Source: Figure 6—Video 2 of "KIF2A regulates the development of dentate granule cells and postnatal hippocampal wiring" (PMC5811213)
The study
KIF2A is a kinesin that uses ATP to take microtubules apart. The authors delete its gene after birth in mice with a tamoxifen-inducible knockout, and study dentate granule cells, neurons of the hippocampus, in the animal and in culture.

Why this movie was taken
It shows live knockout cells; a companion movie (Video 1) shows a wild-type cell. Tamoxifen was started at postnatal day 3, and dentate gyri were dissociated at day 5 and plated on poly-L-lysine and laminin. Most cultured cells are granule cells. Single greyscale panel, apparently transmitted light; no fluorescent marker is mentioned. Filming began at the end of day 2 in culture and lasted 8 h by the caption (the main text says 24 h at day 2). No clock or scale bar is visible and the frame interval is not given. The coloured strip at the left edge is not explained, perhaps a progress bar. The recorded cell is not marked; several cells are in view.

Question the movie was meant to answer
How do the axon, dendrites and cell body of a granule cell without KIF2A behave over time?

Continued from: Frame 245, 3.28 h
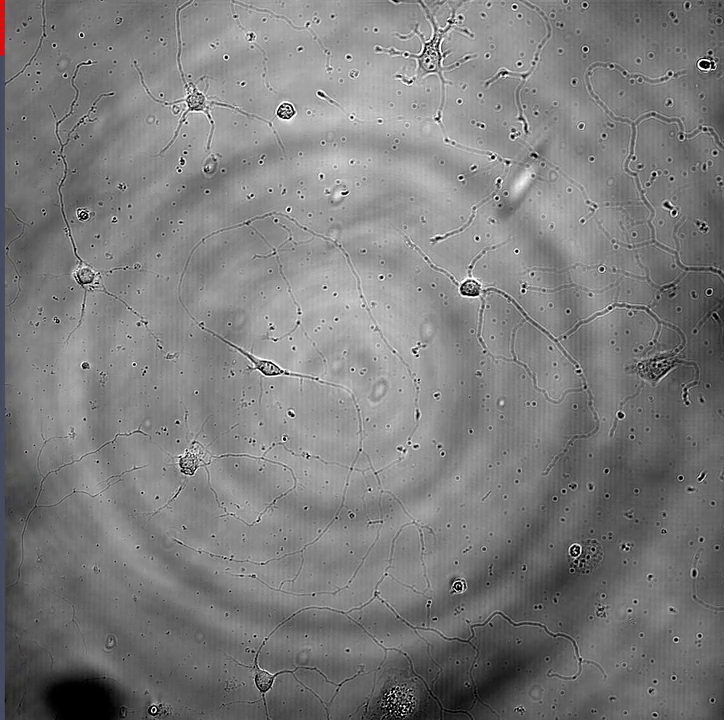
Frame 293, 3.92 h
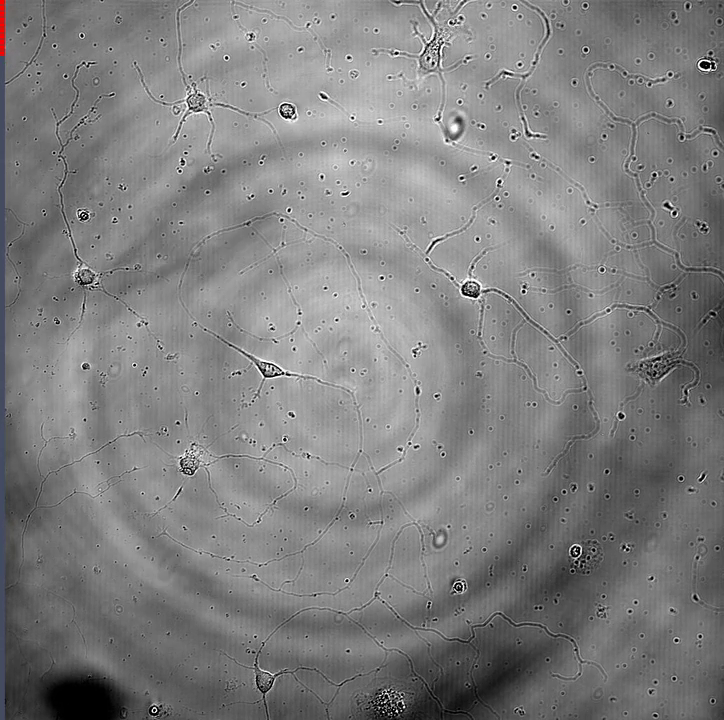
The spindle-shaped neuron is consolidating its young side growth and replacing one cell-body sprout with another. Its hooked twig wavers at first, forks late, then becomes one longer process curving up between the cell body and the loop's arc, probably because microtubules settled into one arm. The collateral's forked tip resolves early into a straight end past the inner branch and then mostly holds. It now joins the loop most strongly through the second sprout, while its original root looks faint.

Around the cell body, the loop-side process thickens. The slender underside process withdraws by about 3.5 h; a thicker one with a splayed tip then grows from nearly the same place. A failed first attempt followed by a sturdier one looks like filopodia being tested until microtubules enter. This would fit weakened restraint without KIF2A, but a wild-type cell could also add minor neurites.

The loop's main end withdraws, leaving a gap about midway, then bridges to the second process again, so even this long shaft cycles at its tip.

The upper multipolar neuron's thick branch resumes growth and now meets or overlaps the round-bodied neuron's long upper neurite. Near that neuron's cell body, short neurites lose or redistribute tips, so retraction continues too.

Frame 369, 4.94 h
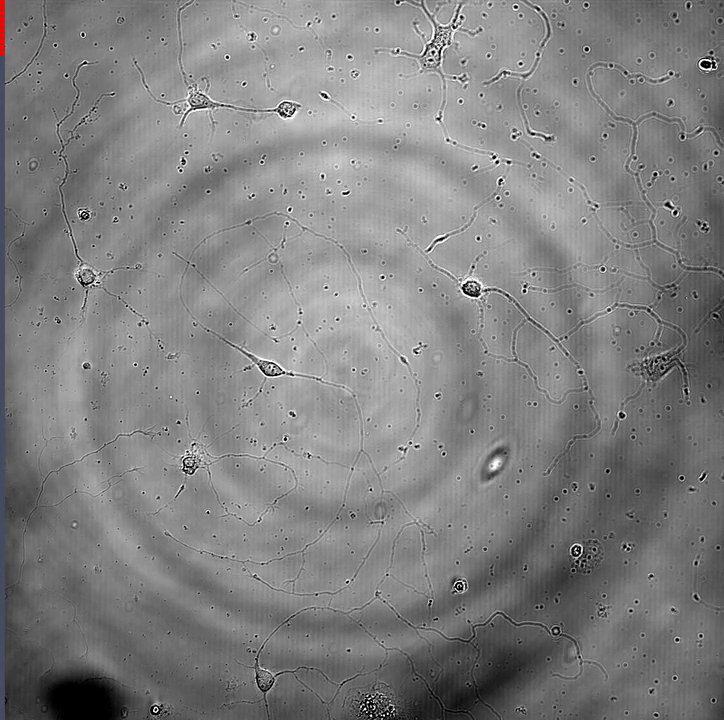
The spindle-shaped neuron is now putting its fastest visible growth into the hooked twig rather than its main shafts. The twig climbs between the cell body and the loop's arc and lays its growth cone on the arc at about 4.5 h. It then falls back, and crosses for good at about 4.85 h, so the cell's own neurite delays but does not stop it.

On the way, from about 4.3 h, the collateral's tip meets the twig's side. Over the next half hour the twig is repeatedly drawn into a kink at that point and straightens when the collateral lets go. Pulling of this kind means that two branches of one cell were really adhering, not just overlapping. The inner side branch also reaches the second process again. Collateral growth fits weakened length control without KIF2A, but a wild-type cell might match it.

The looping neurite itself declines distally: its swelling moves about one cell-body length back toward the cell body, leaving a thinner limb. Perhaps cytoplasm is being withdrawn as branches grow.

The upper-left multipolar neuron becomes more polarized. Its lower neurites shorten or thin, while its process toward the rounded cell straightens and thickens, and late on both cell bodies are drawn out along that line, probably by actomyosin tension across an adhesive link. The stippled cell's curled process also straightens.

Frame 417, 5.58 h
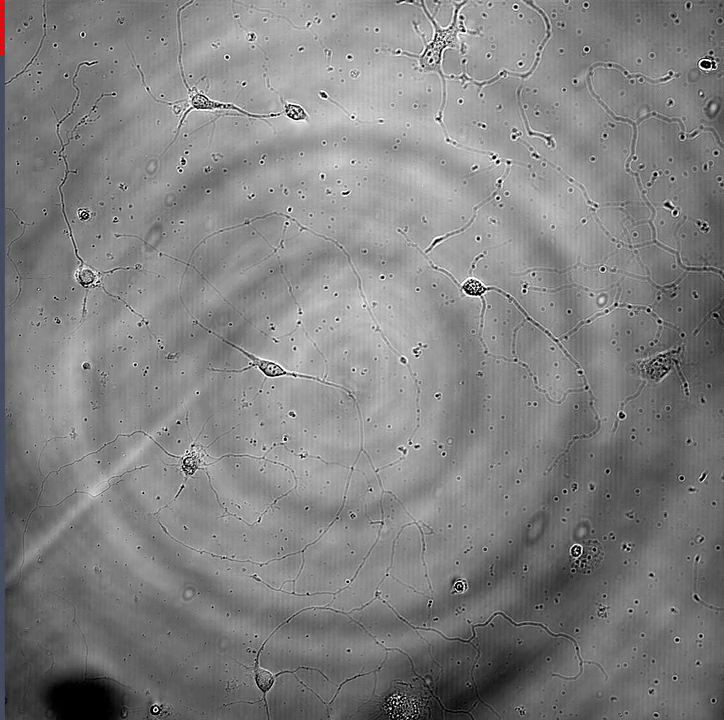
The spindle-shaped neuron is still putting its visible growth into secondary processes. The hooked twig lengthens steadily beyond the loop it crossed and bends outward, so its growth cone probably still finds traction while microtubules fill the shaft behind it. At the cell body, the loop-side process wavers with a forked tip, then becomes one straight, longer neurite. Its underside sibling thins to a faint strand but keeps its length, so it loses content rather than ground, perhaps through competition for membrane and tubulin.

The round-bodied neuron is starting to fail. Its short upper neurite breaks into pieces, its lower neurite is thin for much of the interval, and in the last ten minutes or so the branch linking it to the stippled cell turns into a row of beads and breaks at that cell. Early beading in one arbor suggests local collapse of transport and membrane support, with the cause unknown.

Elsewhere contacts are being made. Another cell's long neurite reaches the spiky, granular cell body by mid-interval and stays there, suggesting adhesion. A side process of the upper multipolar neuron meets its neighbour's neurite. The upper-left multipolar neuron puts out a long lower neurite again, so its apparent polarization was not lasting neurite loss. Its rounded partner shifts slightly outward and becomes spindle-shaped, which fits the start of movement and weakens my earlier suggestion that it was dying.

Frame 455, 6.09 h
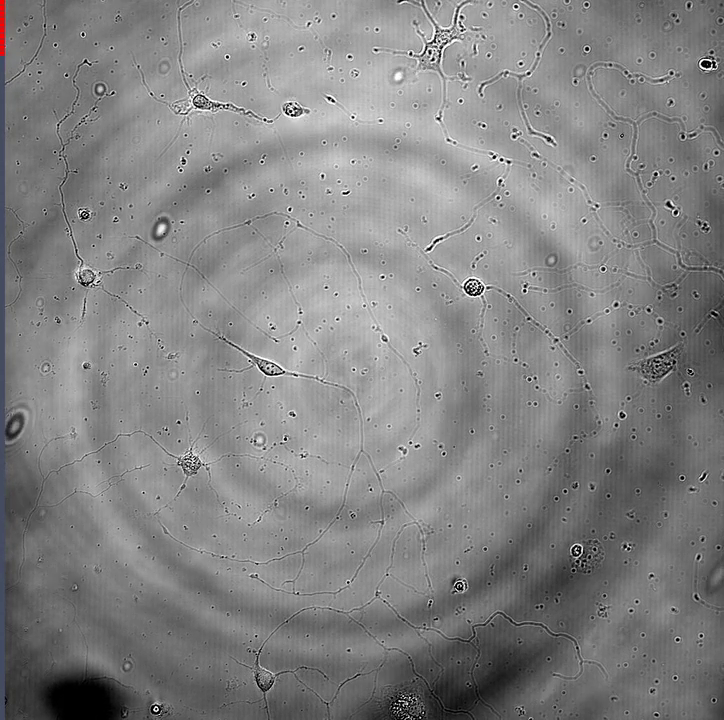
The round-bodied neuron is now degenerating. From about 5.6 h beading spreads from the branch that linked it to the stippled cell through its lower and thick neurites, and by the end its cell body is a granular sphere. Such beading usually means that axonal transport has failed and the microtubule and membrane scaffold is collapsing, perhaps through calcium-activated proteases. This is breakdown in place, unlike the tip withdrawals seen before. The looping neurite beside the spiky, granular cell also beads from mid-interval, and the stippled cell's long processes are reduced to beads and remnants. Nearby neurites stay sharp, so defocus is unlikely. Failure in three cells within about half an hour suggests a shared stress. In other work, deleting KIF2A in developing cortical neurons causes premature neurodegeneration [PMC9887042], but culture stress or light could do the same.

The spindle-shaped neuron survives. Its hooked twig reaches farthest at about 5.9 h, then loses nearly two cell-body lengths in about ten minutes, leaving a thin thread along its old path. Rapid retraction without KIF2A is thus possible, probably by actomyosin pulling. Its loop-side process forks, then shortens and thins. The upper-left multipolar neuron's partner rounds up briefly near the end, then points away again, while its link to that neuron narrows to a thread.

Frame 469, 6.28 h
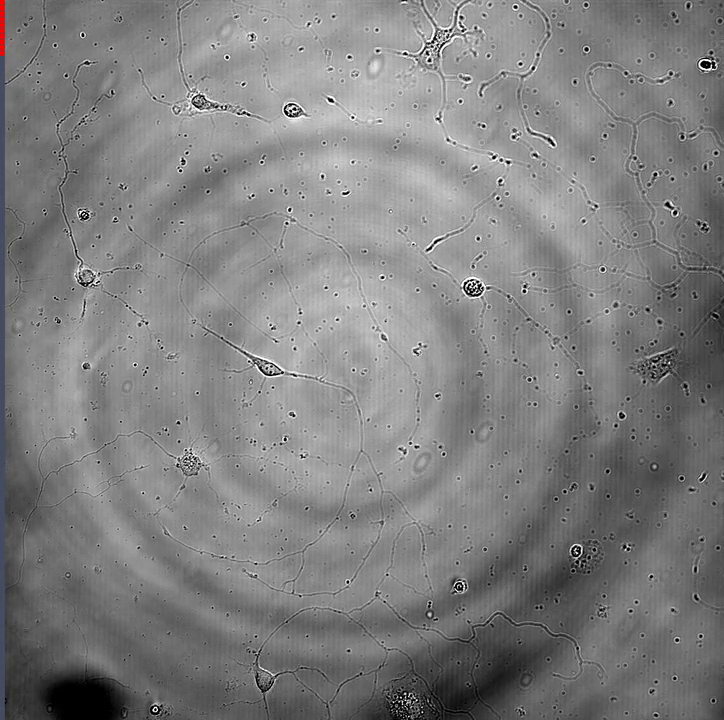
The round-bodied neuron's degeneration now looks settled: its cell body stays a granular sphere and its beaded neurites neither rejoin nor regrow. Most of the collapse was therefore over by 6.09 h. The thread between beads probably still holds some membrane after transport has failed. The spiky, granular cell also loses much of its halo of long, fine projections, which suggests actin-based withdrawal or failing health. The stippled cell's edge becomes more ragged, probably from contraction against remaining adhesions.

The upper-left multipolar neuron's thick process toward its partner becomes granular and bubbly, and the thread between the two cells is almost lost. The tether is probably failing as the process loses its tension or its internal support.

The spindle-shaped neuron stays intact and keeps remodelling. Its hooked twig re-extends late in a new direction, recovering part of the large loss. Its loop-side process shortens slightly while the thin underside process thickens again along the same course, which weakens the idea that one sibling had won a competition. The upper multipolar neuron opens fanned projections beside its cell body, probably actin-driven. Degeneration is thus selective, but its link to KIF2A loss remains unproven.

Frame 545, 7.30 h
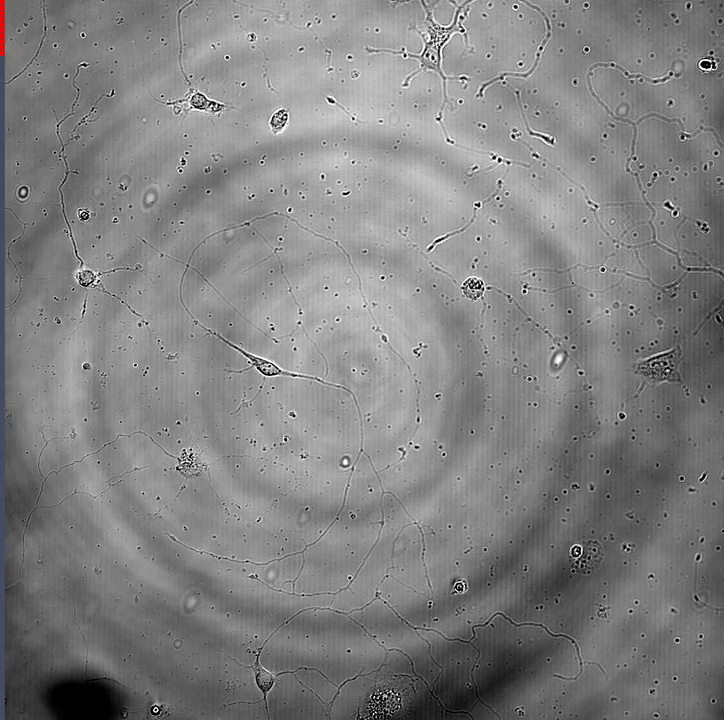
The upper-left multipolar neuron is pulling in its outgrowth. Its thick process toward the former partner shortens over the first half hour or so, leaving a compact body with short projections. Actomyosin contraction or loss of microtubule support could drive this without KIF2A. The partner later moves away and elongates, with a frilled end, so rounding did not mean it had stopped moving; crawling is likely, though sliding on a weak attachment is possible.

The round-bodied neuron's beaded distal neurites fade while its spherical body remains, consistent with remnants breaking up or detaching. The spiky, granular cell becomes a ragged cluster and its lower process loses continuity, so it too is probably degenerating, though the neurite that reached it from another cell stays intact.

The spindle-shaped neuron survives. Its underside process thickens and then extends. Its hooked twig lengthens until about 6.7 h, then withdraws and ends shorter than it began. The second sprout near the apex thins to a beaded strand after the collateral's original root is lost, so growth remains selective. The swelling on the loop's descending limb stays parked, with a thin, beaded limb beyond it.

The upper multipolar neuron's fans resolve into smoother, blunt neurites, perhaps as microtubules enter. The stippled cell regains a broad, smooth edge; having lost its long processes, it may be respreading or flattening as its health fails.

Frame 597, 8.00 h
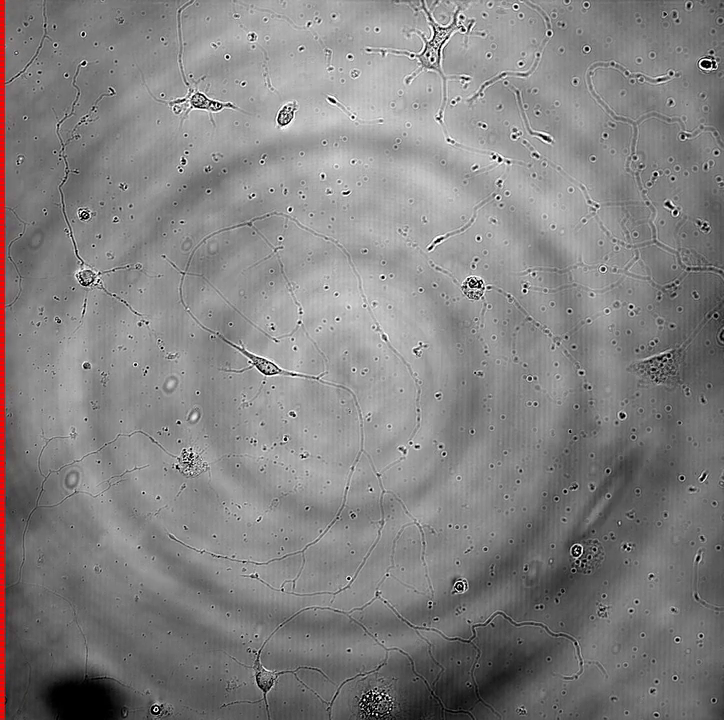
The spindle-shaped neuron ends the movie still trading growth among its minor processes. The hooked twig draws back toward the loop, mostly in the first 25 minutes or so, then roughly holds with its tip still beyond the crossing. As it shortens, the twig is bent into a corner beside the crossing, as expected if twig and loop are stuck together there rather than simply overlapping. At the cell body, the underside process loses the tip it had just gained and thins again, but its shaft keeps its length, while the loop-side one lengthens slightly. Repeated switching suggests shared, labile supplies of membrane and tubulin rather than a settled winner.

The stippled cell spreads into a broad triangle and meets or overlaps a process beyond it. Renewed adhesion is one reading; without its long neurites it could also be a failing cell flattening. The upper-left multipolar neuron regrows side projections, and its former partner stays elongated with only a small shift. The round-bodied neuron's remains persist without regrowth.

Overall, knockout cells sprouted collaterals and processes from the cell body but also retracted them, so KIF2A is not required for all shortening. The companion wild-type cell shows no such cell-body sprouting, which makes this the feature most likely to reflect KIF2A loss, pending more cells.

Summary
Young dentate neurons shape their arbors as actin-rich tips explore, microtubules consolidate some branches, and contraction or microtubule loss removes others. Without KIF2A, these neurons kept remodelling. At 0.00 h, long neurites were already present. The spindle-shaped neuron's looping neurite advanced and withdrew at its tip within the first 0.2 h, and its main shafts then showed no clear net growth. Until about 1.6 h, remodelling was mostly local. From 1.6 to 5.6 h this neuron formed a collateral near the loop's apex and a hooked twig that crossed the loop at about 4.85 h, and from about 2.85 h it sprouted processes from its cell body. Meanwhile the loop's distal limb declined: its tip cycled and drew back, and between about 4.0 and 6.1 h a swelling moved some two cell-body lengths toward the cell body, with a pause and reversal, and then parked. Elsewhere, the upper-left multipolar neuron lost and regrew neurites. Between about 5.5 and 6.1 h the round-bodied neuron degenerated, the spiky, granular cell's looping neurite beaded, and the stippled cell lost its long processes. The spindle-shaped neuron and several others survived to 8.00 h. Exposures are about 3 min apart.

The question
Partly. The spindle-shaped neuron keeps its cell body in place and its two long processes in position, although the loop thins distally, while it adds secondary branches and cell-body processes. Frames at 0.00, 3.28, 4.94 and 8.00 h show this best. In the companion wild-type movie, the central cell's body makes no new process in 8 h, while its short neurite extends and withdraws and fine filopodia come and go. Tip turnover is therefore common to both genotypes, and sprouting from the cell body is the clearest difference. It fits weakened restraint of microtubules; other work assigns KIF2A roles in axon branching and pruning [PMC9887042]. Growth was not unlimited: the twig lost nearly two cell-body lengths within about ten minutes near 6.0 h, so rapid shortening does not require KIF2A. One cell per genotype, no axon or dendrite markers, and no confirmed knockout in each cell limit attribution.

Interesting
1. The spindle-shaped neuron's branches grip one another. The collateral's tip repeatedly pulls the hooked twig into a kink (about 4.3–4.8 h), and the twig later bends beside its crossing with the loop (7.7–8.0 h). Self-contact did not trigger lasting repulsion. I am fairly confident of adhesion from the pulling, not of the molecules. Sparse membrane labelling and blocking candidate adhesion molecules in both genotypes would test it.

2. Processes at that cell body trade prominence: the underside one thins by 5.58 h, thickens and extends by 7.30 h, then thins again while its loop-side sibling lengthens slightly. Its shaft persists throughout. They may compete for tubulin or membrane. I am moderately sure of the switching, but not of competition. Imaging EB3 and tubulin, then cutting one process by laser, would test whether its sibling responds.

3. Three cells' neurites bead or break up between about 5.5 and 6.1 h while neighbouring neurites stay intact. This suggests a shared stress with cell-specific vulnerability. I am confident of the round-bodied neuron's degeneration, not its cause; the wild-type movie also shows a cell rounding and thinning its neurites after about 6 h. Calcium and caspase reporters, SARM1 inhibition, reduced light and matched wild-type cultures would separate axon-death pathways, phototoxicity and genotype.

